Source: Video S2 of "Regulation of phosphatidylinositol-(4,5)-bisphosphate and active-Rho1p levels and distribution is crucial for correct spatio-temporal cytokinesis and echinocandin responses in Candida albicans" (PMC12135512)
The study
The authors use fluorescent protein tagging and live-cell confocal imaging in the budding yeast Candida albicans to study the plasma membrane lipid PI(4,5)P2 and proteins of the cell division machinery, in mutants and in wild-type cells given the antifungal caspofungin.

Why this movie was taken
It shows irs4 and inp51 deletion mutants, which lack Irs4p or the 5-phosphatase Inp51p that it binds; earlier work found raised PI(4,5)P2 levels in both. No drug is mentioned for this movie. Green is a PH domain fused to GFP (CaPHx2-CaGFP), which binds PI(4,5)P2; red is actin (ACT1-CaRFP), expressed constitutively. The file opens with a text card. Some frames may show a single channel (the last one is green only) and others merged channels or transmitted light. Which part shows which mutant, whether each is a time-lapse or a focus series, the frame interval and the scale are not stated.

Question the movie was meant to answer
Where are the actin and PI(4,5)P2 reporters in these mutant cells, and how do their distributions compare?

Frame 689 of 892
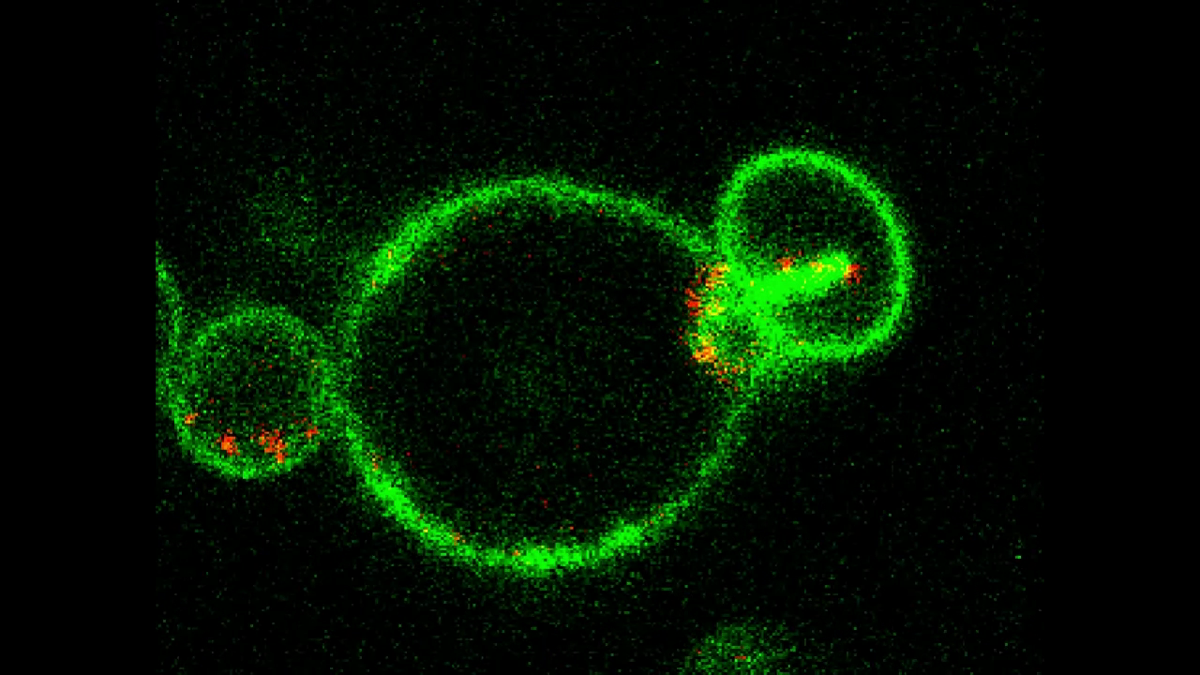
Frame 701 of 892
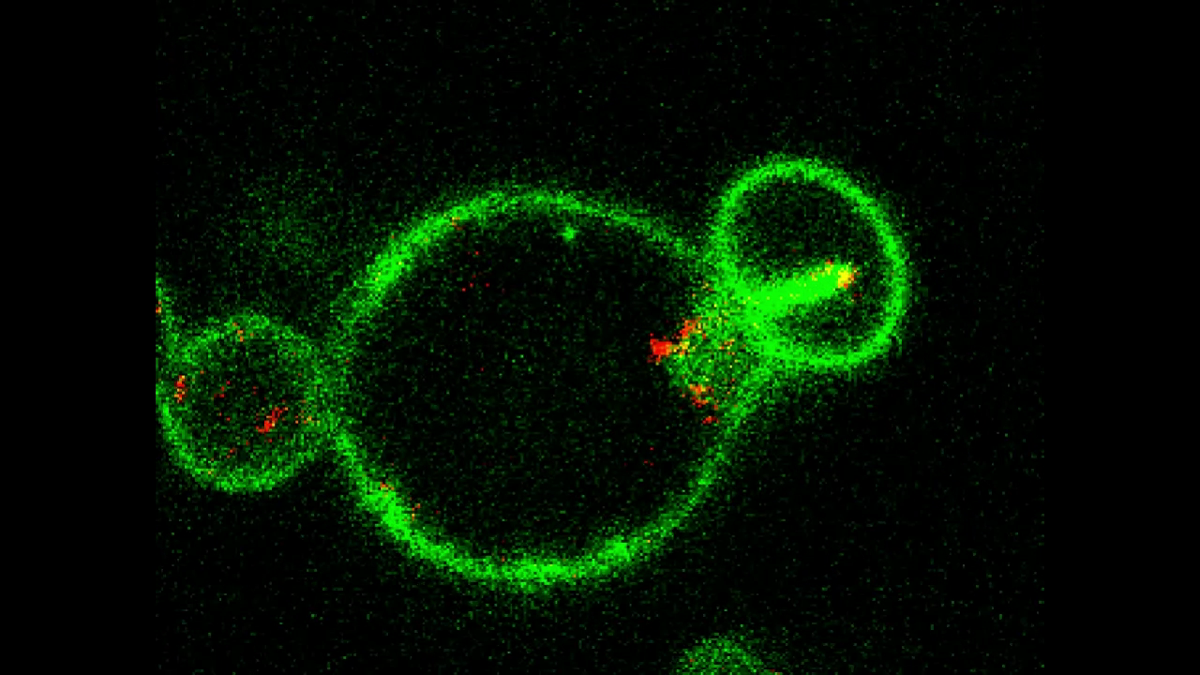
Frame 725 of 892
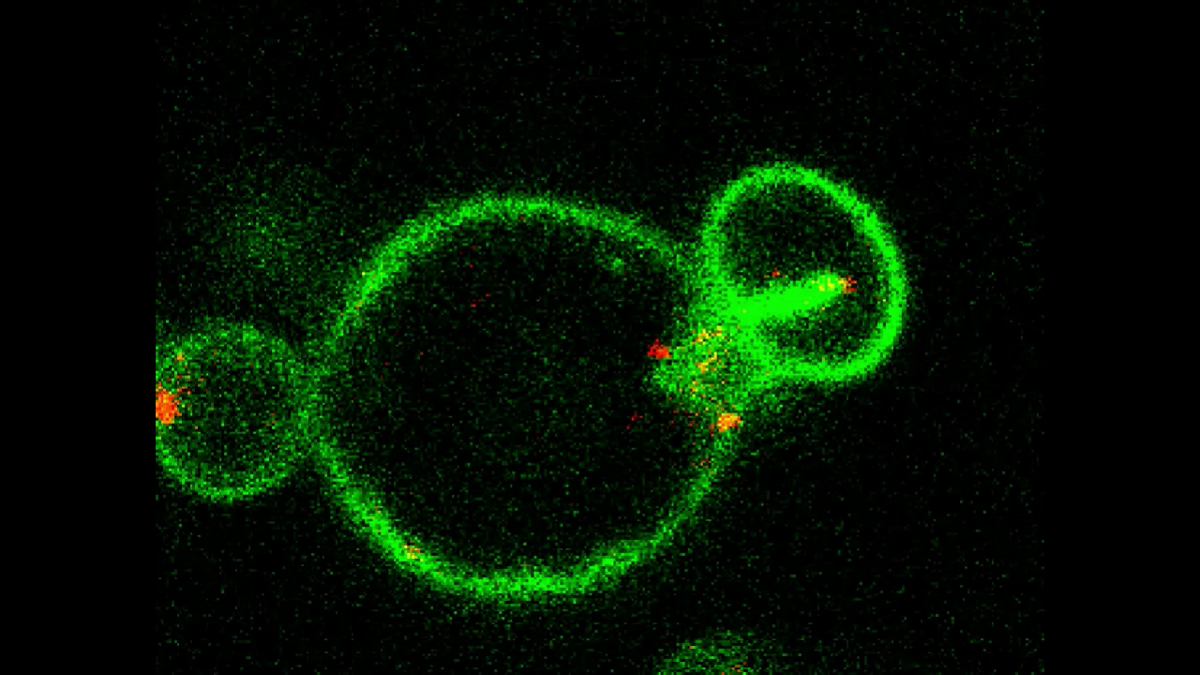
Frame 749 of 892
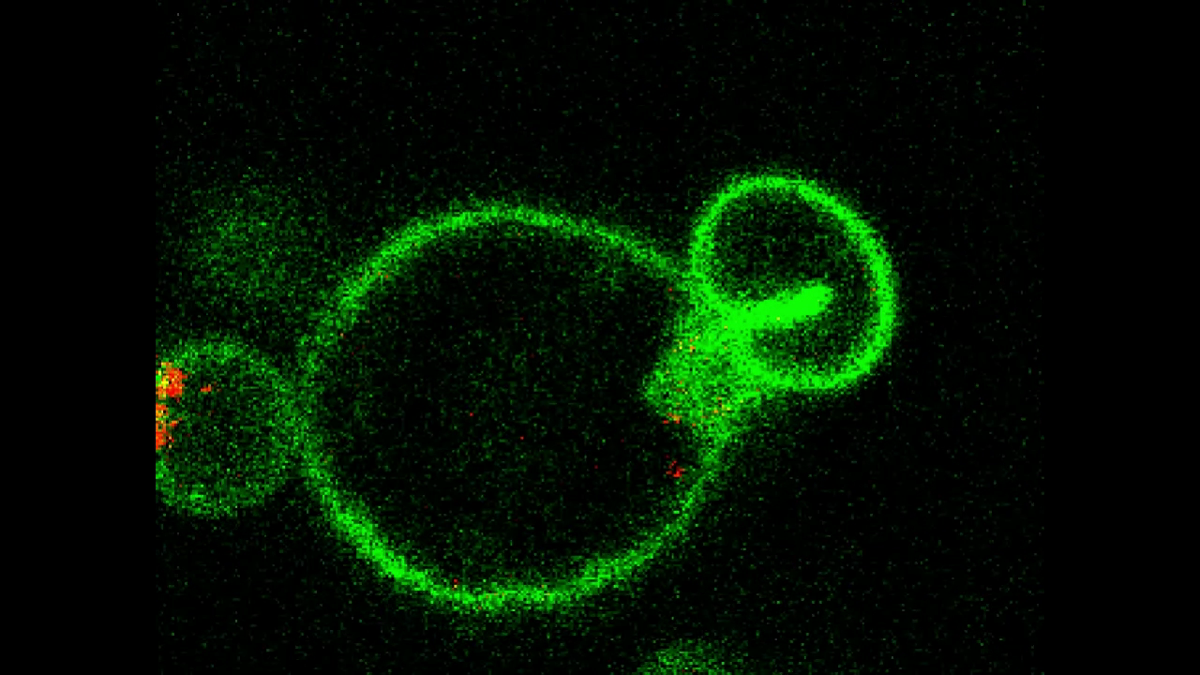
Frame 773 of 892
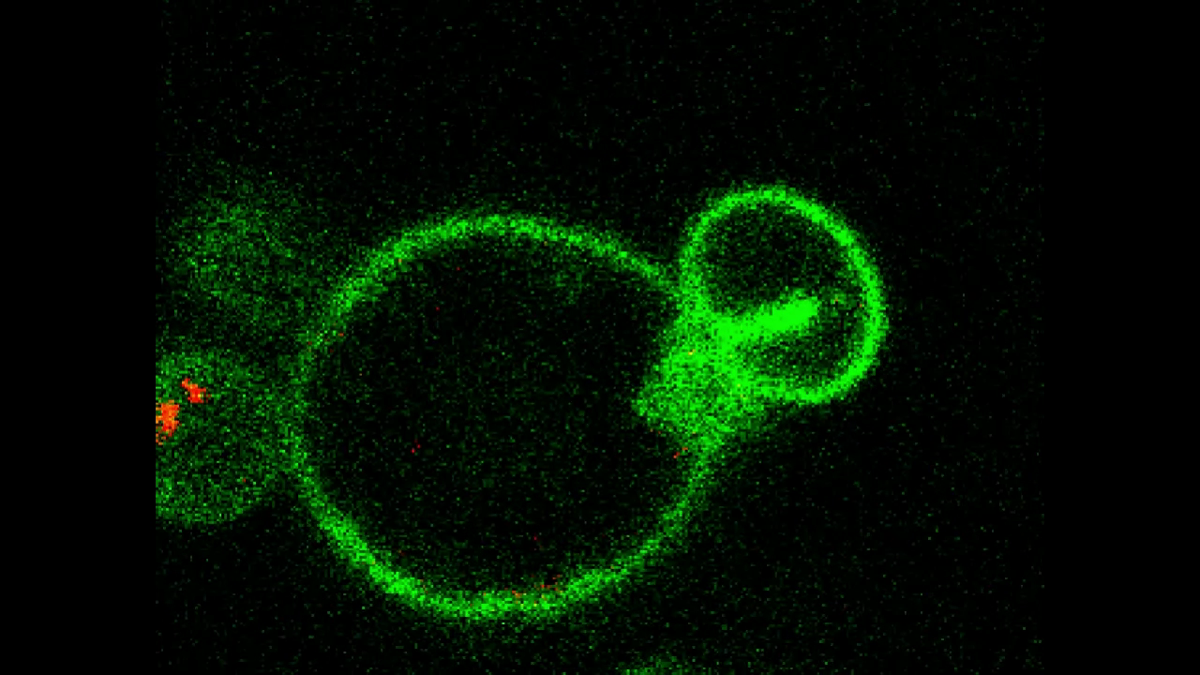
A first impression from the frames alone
The finger stays straight, rooted and almost constant in length after losing its actin, as if it had a rigid core. Seen: after about 682-689 the finger keeps its length, straightness and direction relative to the bud, first with an actin cap (to about 733) and then with almost none (749 onward). Inference: a bare membrane tube would be expected to bend, retract or vesiculate without a scaffold, so wall material such as chitin or glucan, or a septin scaffold, may fill or line it. That would make it a wall ingrowth, not a stalled endocytic tube. The contents are not visible.

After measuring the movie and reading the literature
Membrane finger keeps its shape after actin leaves
In one mutant yeast cell with too much of a membrane signalling lipid, a finger of cell membrane grew into a bud with actin at its tip and then kept its length and direction after the actin signal went, as a filling of misplaced cell wall, already reported for such mutants but not visible in this film, would allow.

What is missing comes first: nothing in this movie shows what is inside the finger or tests its stiffness. No wall stain, septin tag, electron microscopy or actin drug was used on it, and it is one finger in one cell (1 of 1).

The behaviour itself is real. A green finger enters the older bud from the neck, led by red actin. The clip is 27 images. Measured in the bud's frame, the finger grew from 77 to 118 px by frame 705, slightly later than the first reader said. In the next 16 of 16 images its length was 116.4 +/- 2.0 px, its angle 13.0 +/- 1.2 degrees, and neither had a significant slope. From 741 the red on the finger equals that on the plain bud membrane (about 15 units, down from 33-80), so no actin is detectable. Actin is still visible elsewhere until 801, including a spot in the same bud at 789-801. That makes six images a fair test; in the seven later ones red is nearly gone everywhere.

The finger is about twice as wide as one membrane and carries 1.5-1.95 times the signal. Two membranes with a gap would look so, but a plate cut by the focal plane would too.

Other structures agree only in part. In part 2a two of two actin-poor patches last through 19 of 19 images, so durability repeats. Both become shallower, though (about 0.55 to 0.44 and 0.37 to 0.28 of the radius), while the cell seems to turn and the fits are rough. An actin-capped hook bends and shortens. Patches persist in S1 and S3 as short lumps. S1, S3 and S5 have no actin marker, and S6 ends too early. So a straight, fixed finger is seen once, not as a rule.

The wall idea is plausible and old. The source says that these mutants' invaginations hold chitin, septins and wall material, and a review I opened says that C. albicans inp51 mutants form tubular cell wall invaginations (PMC5753163). I therefore rate a septum-like, wall-containing ingrowth at about 75%, a septin or BAR coat without wall at 15%, and a stalled endocytic tube at 5%. Staying still is not proof of stiffness, because nothing is known to push on the finger.

New, and small, is the order of events in a living mutant cell: growth with actin, arrest, actin loss, unchanged shape. The paper describes actin separation only in drug-treated wild type and its Fig 2 is a single time point. Calofluor-type wall staining with septin time-lapse, and an actin inhibitor, would decide it.

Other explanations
1. Membrane tube or sheet held by a septin or BAR-protein coat with no wall: about 15%. For: septins occur in these patches. Against: wall material is reported with them. Both may hold.
2. Stalled endocytic tube: about 5%. For: actin at the tip. Against: length of about 1.2 bud radii, rise from the neck after actin gathers there, persistence with no detectable actin.
3. Other: about 5%.
Separate questions. Actin lost only to bleaching or focus: under 5% for 741-801, because actin is visible elsewhere including the same bud; undecidable from 813. A pool below detection cannot be excluded. 
Finger or plate cut by the focal plane: cannot be told from one plane, about 40% plate. 
Repeated or frozen images: excluded by changes at every step.
Stability needs no stiffness if nothing pushes on the finger: not excluded by any measurement here.

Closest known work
PMC5753163 (opened, selected passages): nearest. It states that tubular cell wall invaginations like those of C. albicans sur7 mutants were observed in an inp51 mutant, linked to PI(4,5)P2 and septins. Same: species, mutant, wall-filled tubes. Differs: a review, no live actin sequence.
PMC12135512 (source, opened): same structures and reporters; actin dissociation described only in drug-treated wild type.
Not opened: Badrane 2012, the primary report, cited; PMC4958186, an id guessed from memory, was unavailable; PMC2887802, sur7 mutant, only its opening seen.
Left as new: the order of events in one live mutant cell (growth with actin, arrest, actin loss, unchanged shape).

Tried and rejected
Bleaching alone as the cause of actin loss: rejected for 741-801, not testable from 813. Drift hiding growth or shrinkage: rejected by the bud-frame measurement. Clipping as the cause of the double width: not supported, since the last image with 3% saturated pixels keeps it. Finger brightness as evidence of stability: dropped, it follows the bud membrane at a ratio of 1.00-1.14. 'Fingers are straight' as a rule: rejected by the 2a hook. My earlier claim that wall-filled invaginations are known not to need actin: withdrawn, I have no source for it.

